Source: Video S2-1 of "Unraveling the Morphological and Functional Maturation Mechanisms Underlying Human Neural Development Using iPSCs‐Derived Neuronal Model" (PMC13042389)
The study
The authors reprogram human urine-derived epithelial cells into induced pluripotent stem cells (hiPSCs), culture them with a mixture of small molecules and proteins (SMP) meant to turn them into neurons, or with vehicle medium, and compare the shape, electrical activity and gene expression of the resulting cells.

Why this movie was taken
It is the vehicle condition of a calcium-imaging comparison; a companion movie shows SMP-treated cells. The hiPSCs were kept for 30 days in vitro in vehicle medium (neurobasal/B-27 with 0.1% DMSO, no SMP), then loaded for 30 minutes with the calcium dye Fluo-4 AM (green, brighter when intracellular calcium rises). No stimulus during the recording is mentioned. Single panel, one field of view. Images were taken every 0.4 s for about 3 min; the printed clock (hours:minutes:seconds) runs from 00:00:00 to 00:02:55. The file contains repeated frames. Scale bar 20 µm.

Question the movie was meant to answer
Does intracellular calcium change over time in these cells without stimulation, and if so in which cells, how often, and with what timing between cells?

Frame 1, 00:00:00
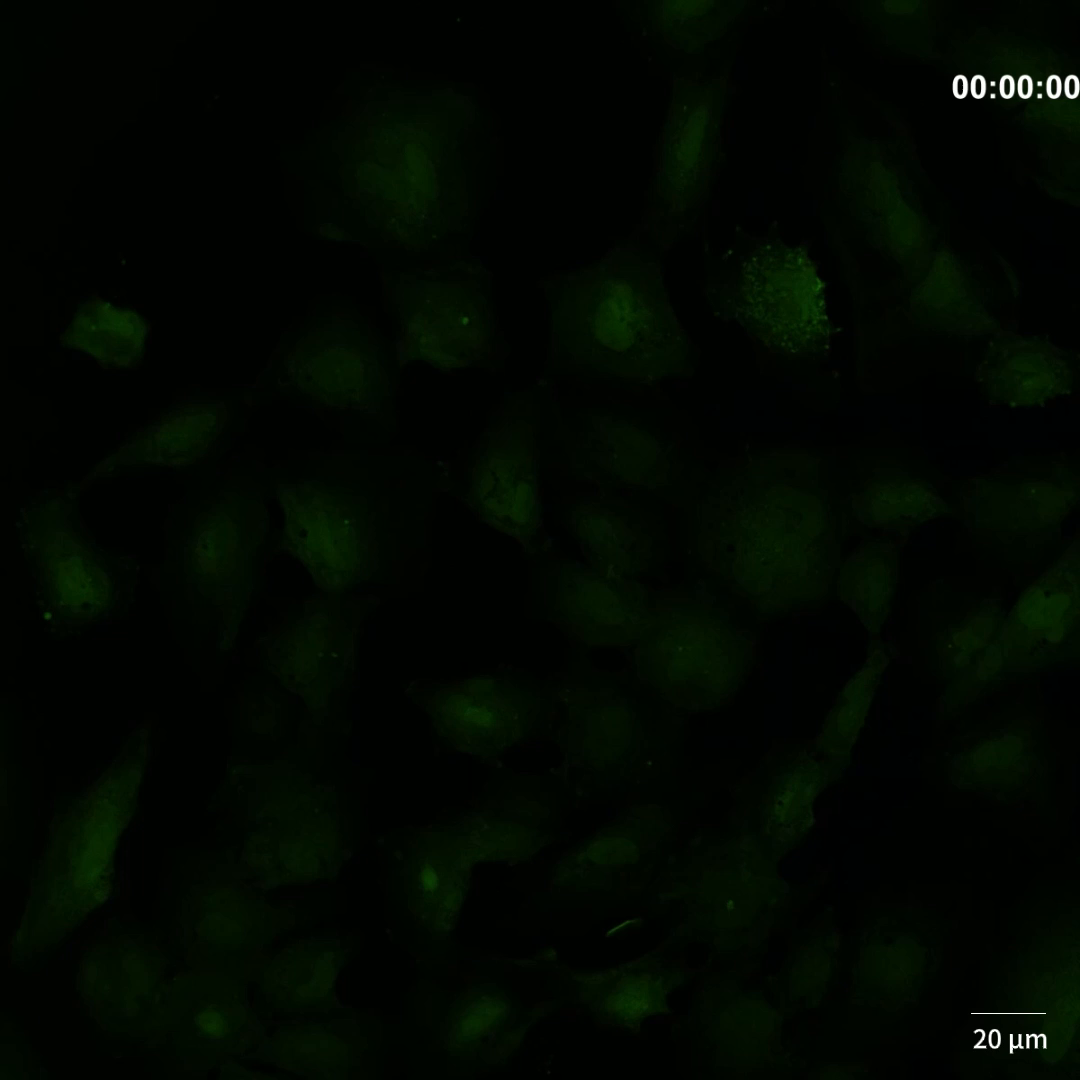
These are hiPSC descendants kept for 30 days without the neuralizing mixture, and most have spread into broad, flat polygons or short spindles that touch their neighbours in a loose sheet. I see no network of long, branching neurites, so their form is closer to epithelial or mesenchymal cells than to neurons, although shape alone cannot fix identity.

Resting cells generally hold cytosolic calcium near 100 nM by pumping it out across the plasma membrane and into the endoplasmic reticulum. A rise can come from voltage-gated channels during firing, from IP3 receptors releasing stored calcium, or from other entry routes; gap junctions or released ATP can pass it to neighbours. Timing can help separate these: brief, repeated transients would suggest excitability, while slow, isolated rises or spreading waves would suggest store release.

At the start, nearly all cells show low Fluo-4 signal, consistent with resting calcium. The somewhat brighter signal over cell centres probably reflects greater thickness and dye in the nucleus. One compact, spiky-edged cell carries many bright puncta, perhaps dye trapped in organelles or a retracting, stressed cell. Since Fluo-4 is not ratiometric, differences between cells may reflect loading; only changes within a cell over time will report calcium activity.

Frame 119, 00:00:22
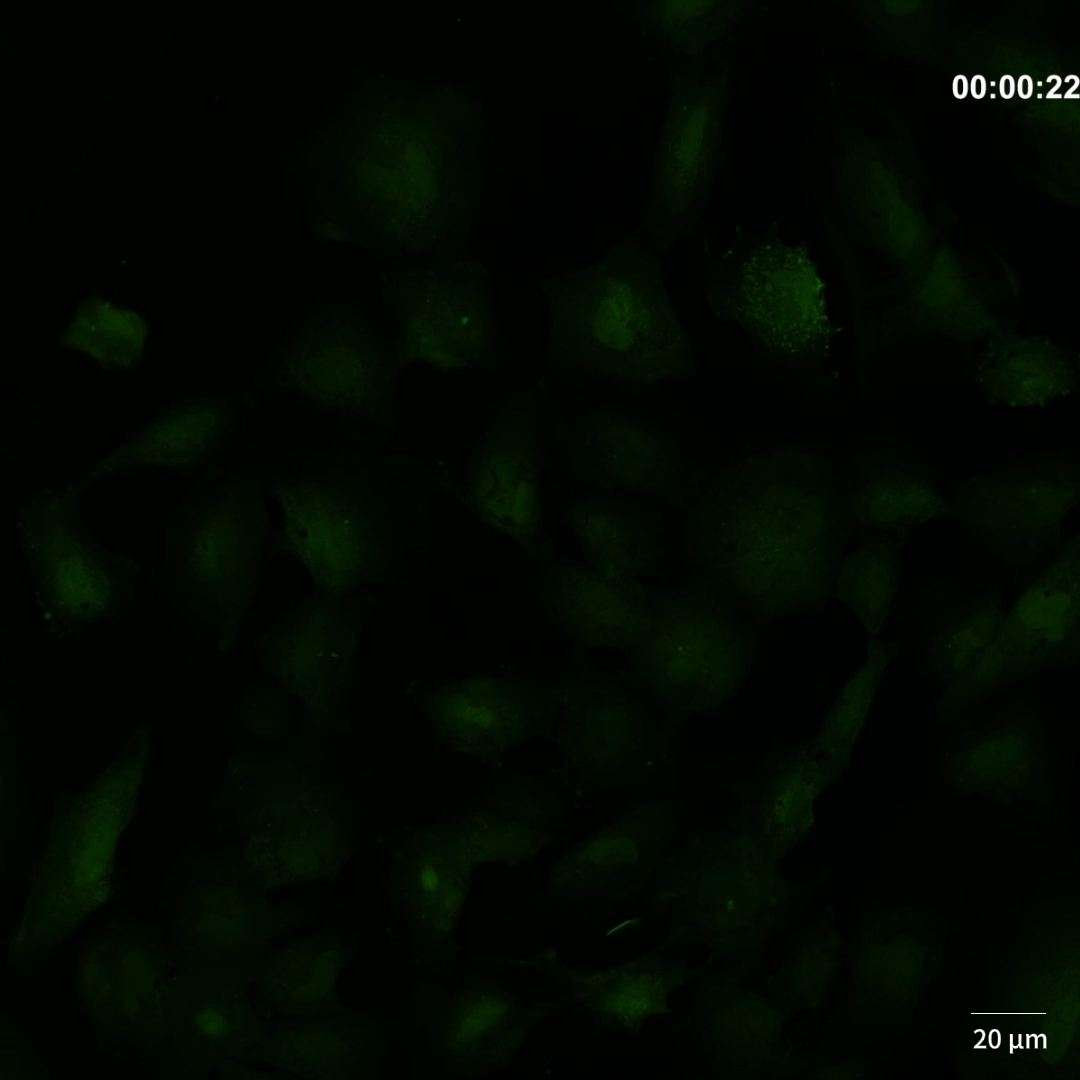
The cells hold their calcium at rest over these 22 s: no cell brightens and recovers, and no wave passes between touching neighbours. Influx and store release therefore seem to stay balanced by pumping, with no sign of coordinated activity. Images 0.4 s apart would show a rise lasting a second or more, but weaker or shorter events are still possible, so this does not prove the cells are inexcitable.

The bright puncta in the compact, spiky-edged cell keep much the same arrangement while fading slightly. Localized calcium release is far briefer (puffs in HEK cells last about 30 ms [PMC6127726]), so their persistence favours dye held in organelles or at the cell surface. The slight fading is probably bleaching, dye loss or focus rather than falling calcium, since most other cells also dim by a few percent without any preceding rise.

A small spot at the margin of a spread cell on the left edge of the sheet behaves differently: it loses about a third of its signal while the cytoplasm beside it hardly changes. It is therefore probably a separate dye-holding compartment, such as a bleb or vesicle, although a move out of focus would look similar.

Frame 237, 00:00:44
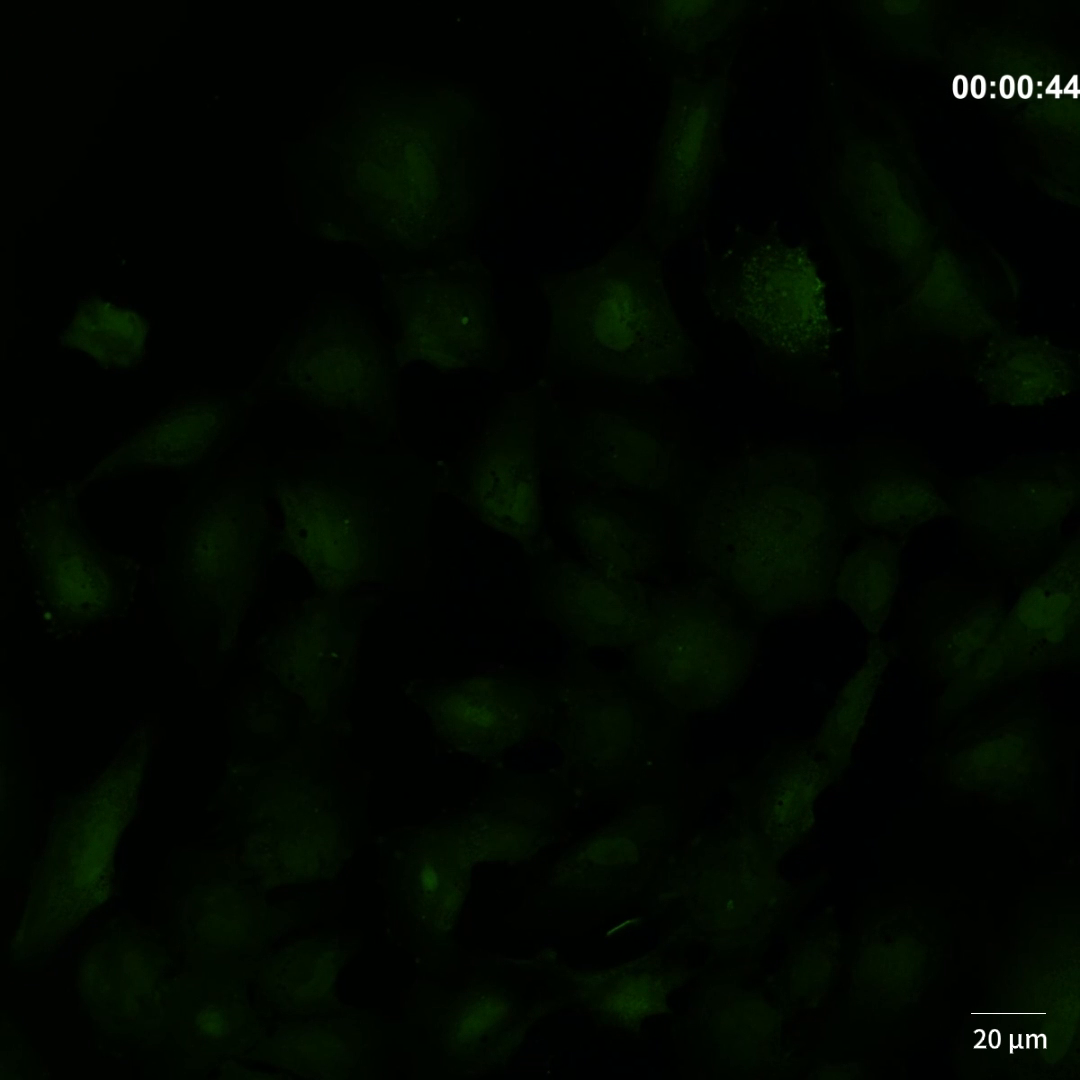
One cell briefly raises its calcium, the first activity in the recording: the small teardrop-shaped cell hanging between the large round cell and the spindle in the right half of the sheet. Beginning near 00:00:36, Fluo-4 in the middle of this cell climbs by about 40% over some two seconds, strongest at one side of its nuclear region, and spreads weakly through the body. It has mostly subsided by 00:00:44. Its neighbours stay flat, so the rise is not shared.

A rise that starts at one place, spreads within the cell and fades over seconds fits local store release through IP3 receptors better than neuronal firing, which would usually lift the whole cell body within a fraction of a second. That source is a guess, since nothing here blocks stores or entry. Single puffs are too brief to explain it (about 30 ms in HEK cells [PMC6127726]), so many release sites would have to act together.

The other cells remain near rest, slightly dimmer than at the start. The spot on the left-edge cell stops fading at about 00:00:31 and then regains its starting brightness, again without a matching change in the cytoplasm.

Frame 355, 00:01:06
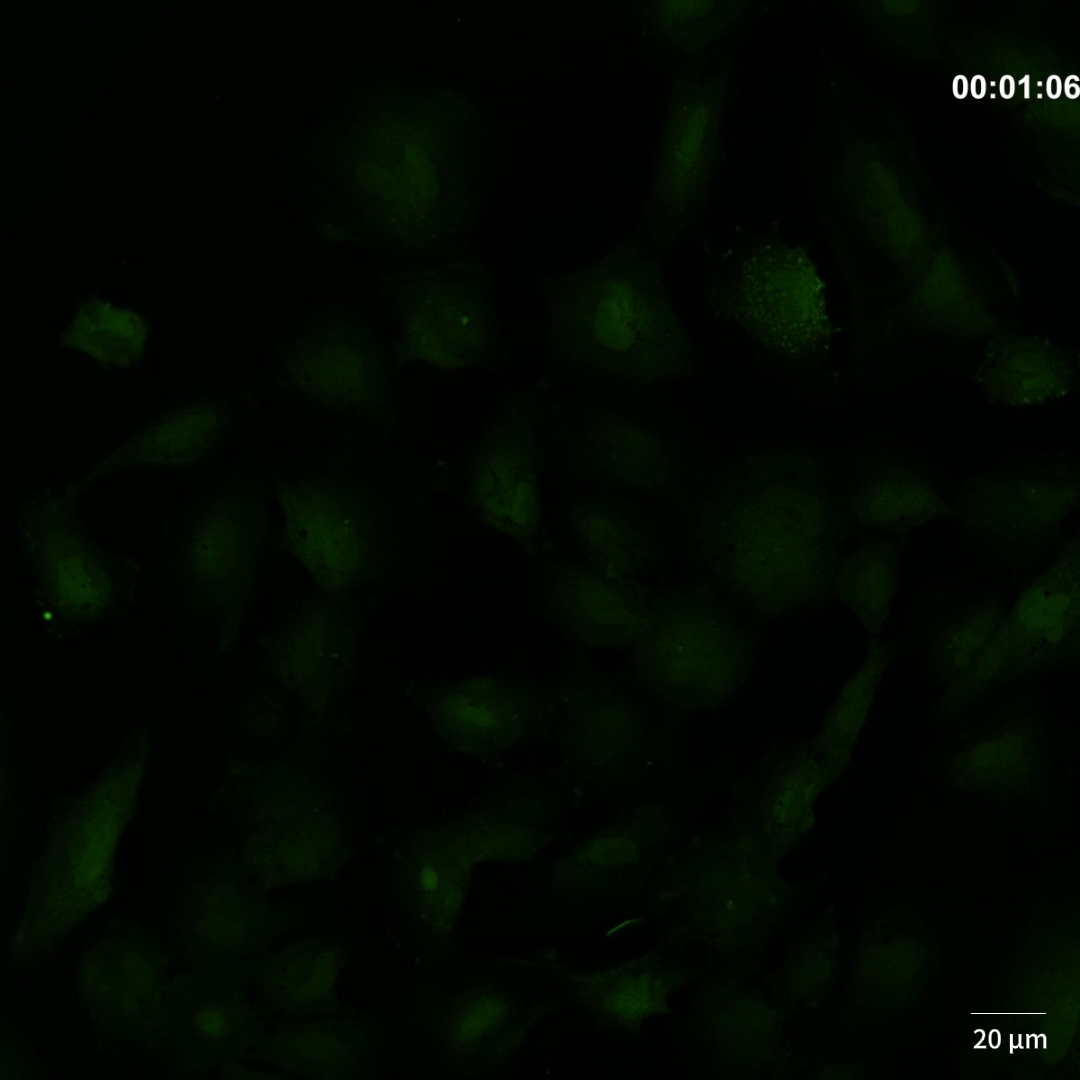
A second cell shows a local calcium rise: the oval cell just above the teardrop cell. Near 00:00:59 a patch in its body brightens by roughly 30% within about a second, then weakens while the body as a whole settles about 5% higher. The teardrop cell itself does not respond. The two neighbours are thus active some 20 s apart, too far apart for an ordinary calcium wave crossing a shared border, so separate events are likelier. This rise is weaker and less certain than the teardrop cell's.

The largest local change is the spot at the margin of the left-edge cell. It brightens about 2.5-fold, mostly between 00:00:45 and 00:00:57, and then levels off, while the adjoining cytoplasm stays flat. It is under 2 µm across and neither moves nor widens. Calcium released or entering there should spread into the cell, as it does in the oval cell. A sustained, confined rise therefore fits better with a bleb, vesicle or membrane fragment that holds dye and is either taking up calcium or moving into the focal plane.

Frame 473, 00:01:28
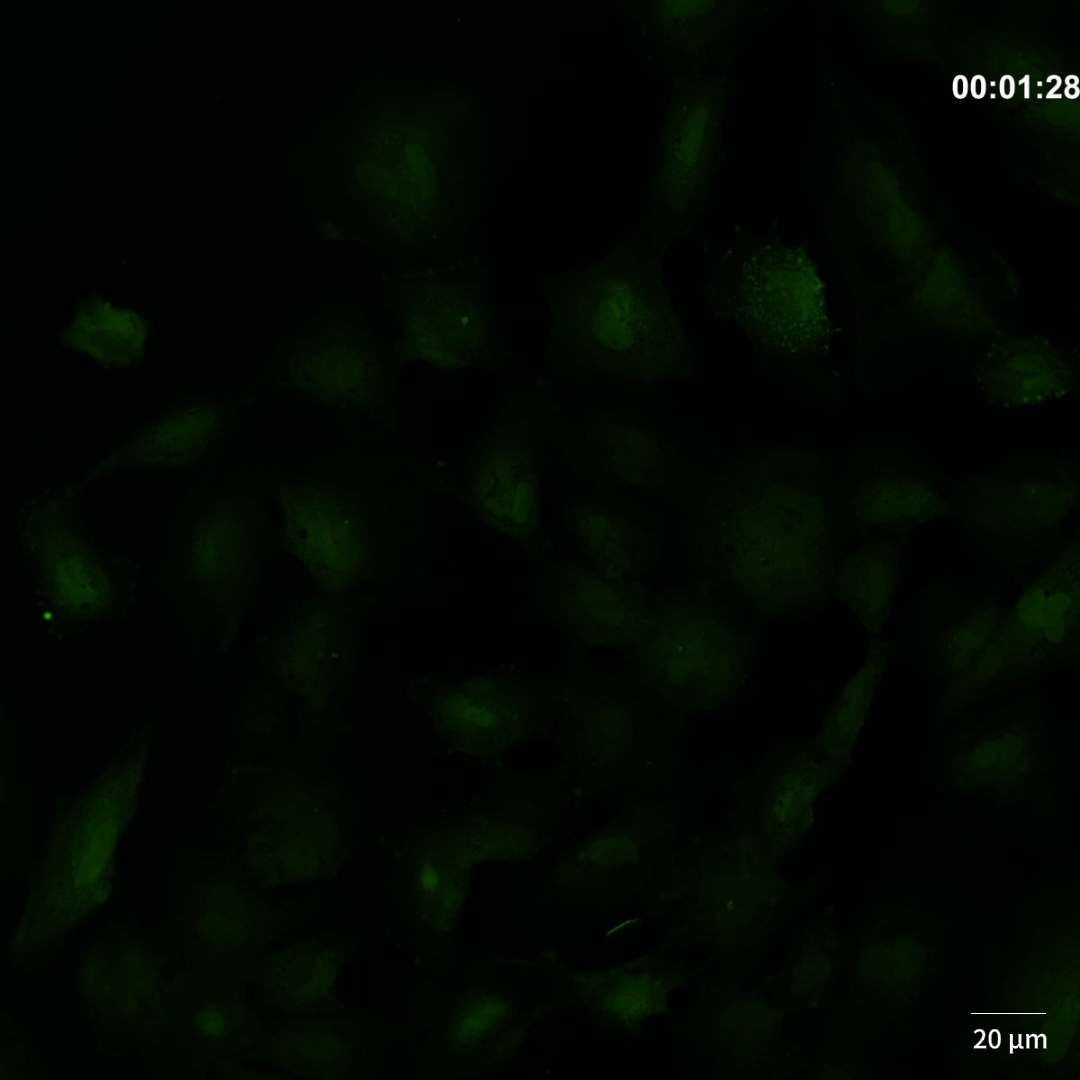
The clearest calcium transient so far arises in the broad cell at the upper right corner of the sheet. At 00:01:24 a focus about 3 µm wide lights up, roughly doubles in Fluo-4 signal within a second, and widens to about 6 µm over the next second or so. It then drops by half within about two seconds and leaves a weak tail. The signal stays in that cell; its neighbours do not follow.

This growth and fall are what calcium spreading from a local source, then being pumped away or diluted, should look like. A focus shift or a drifting particle would not widen and decay in this way. Store release recruiting neighbouring IP3 receptors is the likeliest cause, and local entry through the membrane is possible. Because most of the cell never joins in, it does not resemble a firing neuron. In other work, human mesenchymal stem cells on glass commonly show spontaneous calcium oscillations (about 81% of cells [PMC4203723]), so such activity does not require a neuron.

The spot on the left-edge cell, by contrast, stays bright and confined, as expected of a sealed bleb or vesicle. That cell's cytoplasm and nucleus brighten together by about 5%, too slowly to be a transient.

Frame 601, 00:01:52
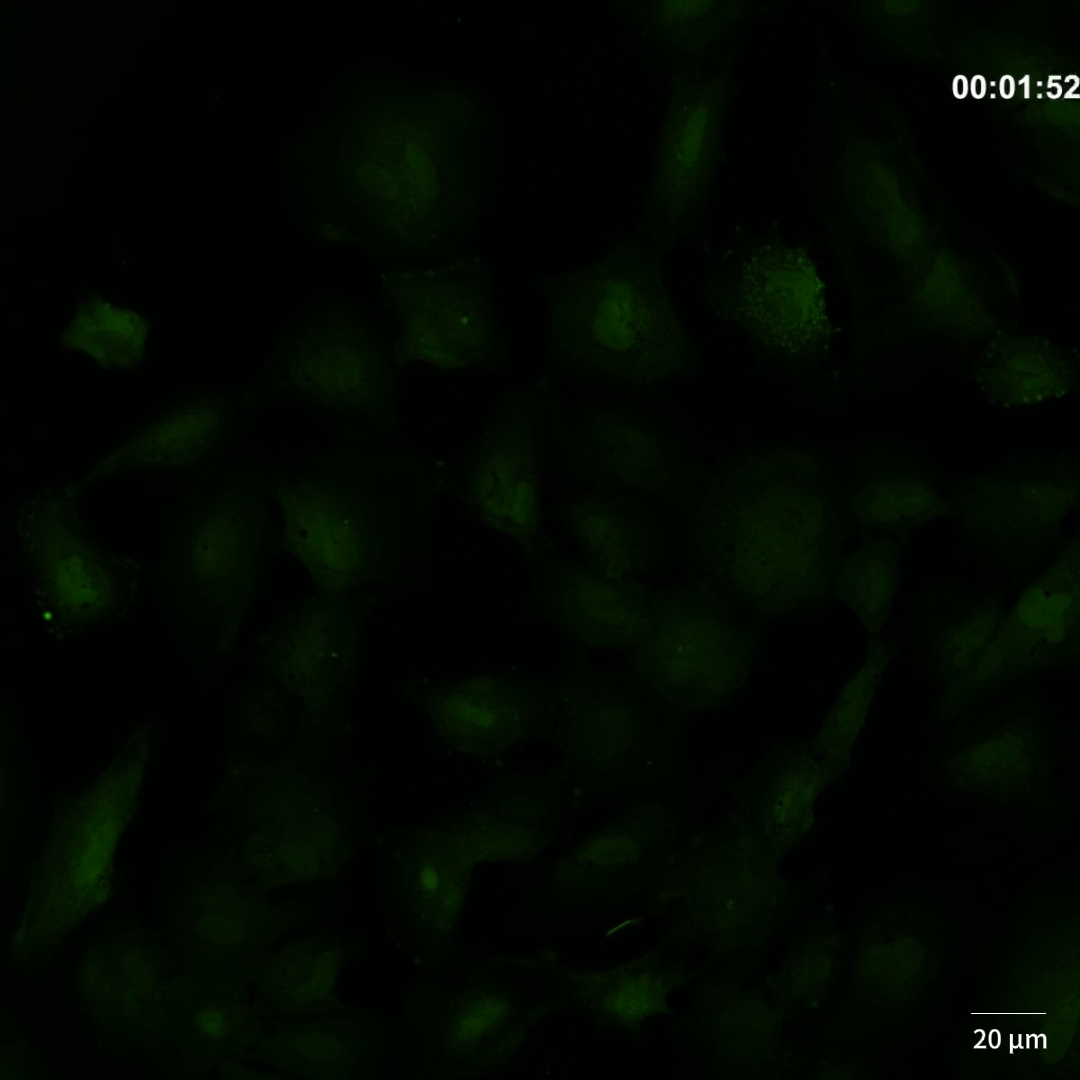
The upper-right cell finishes its recovery, with the last of its transient gone by about 00:01:34, and does not fire again. From about 00:01:39 one of the dim oval cells left of the large round cell shows a weaker, slower change: a patch in it rises by about 40% over seven seconds and spreads a little. This could be slow store release, but the cell is so dim that I hold it only as a possible event. The picture is held still from about 00:01:48 while the clock runs on, so the end of the rise, and anything else after that moment, cannot be seen.

Another change is slow and shared. The left-edge cell, the long spindle at lower left and several others brighten by roughly 5 to 10% over this interval, in cytoplasm and nucleus alike, and dots along the upper rim of the square-shaped cell become distinctly clearer. The spiky cell's puncta weaken at the same time. Thin edges sharpening while other structures blur fits the focal plane moving relative to the cells better than calcium entry at many points, although a slow calcium rise in some cells cannot be excluded. The spot on the left-edge cell stays confined and begins to fade.

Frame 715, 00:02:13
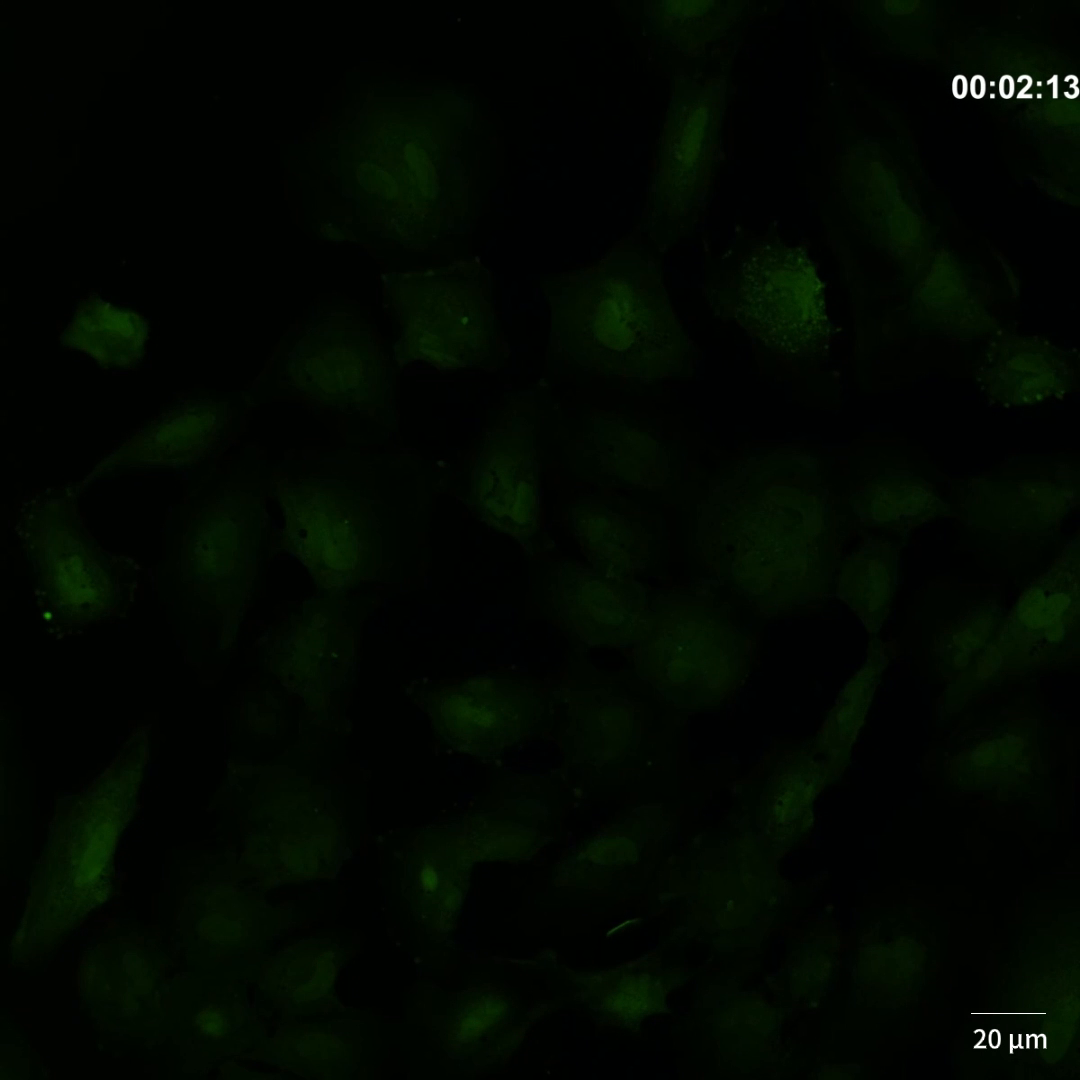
The cells reveal little about their calcium in this interval, because the picture is held still until 00:02:00 and is then too coarse for fine detail until about 00:02:10. A large, cell-wide rise would still have shown after 00:02:00, and none does; a small local event like the one in the upper-right cell could have come and gone unseen.

When detail returns, the slow brightening has gone a little further. Calcium generally passes through nuclear pores, so a real cytosolic rise should reach the nucleus too. Nucleus and cytoplasm do climb together in the left-edge cell and the long spindle at lower left, while the nucleus of the broad polygonal cell left of the spiky one gains only about 4%. This unevenness allows two readings: a few cells may be letting calcium drift upward, or a changing focal plane may favour some cells over others. The dots along the square cell's rim are still clear after the detail returns, so they are real structures, and the focal reading remains the simpler one.

The patch that had been rising in the dim oval cell has fallen most of the way back. The spot on the left-edge cell is still bright and confined.

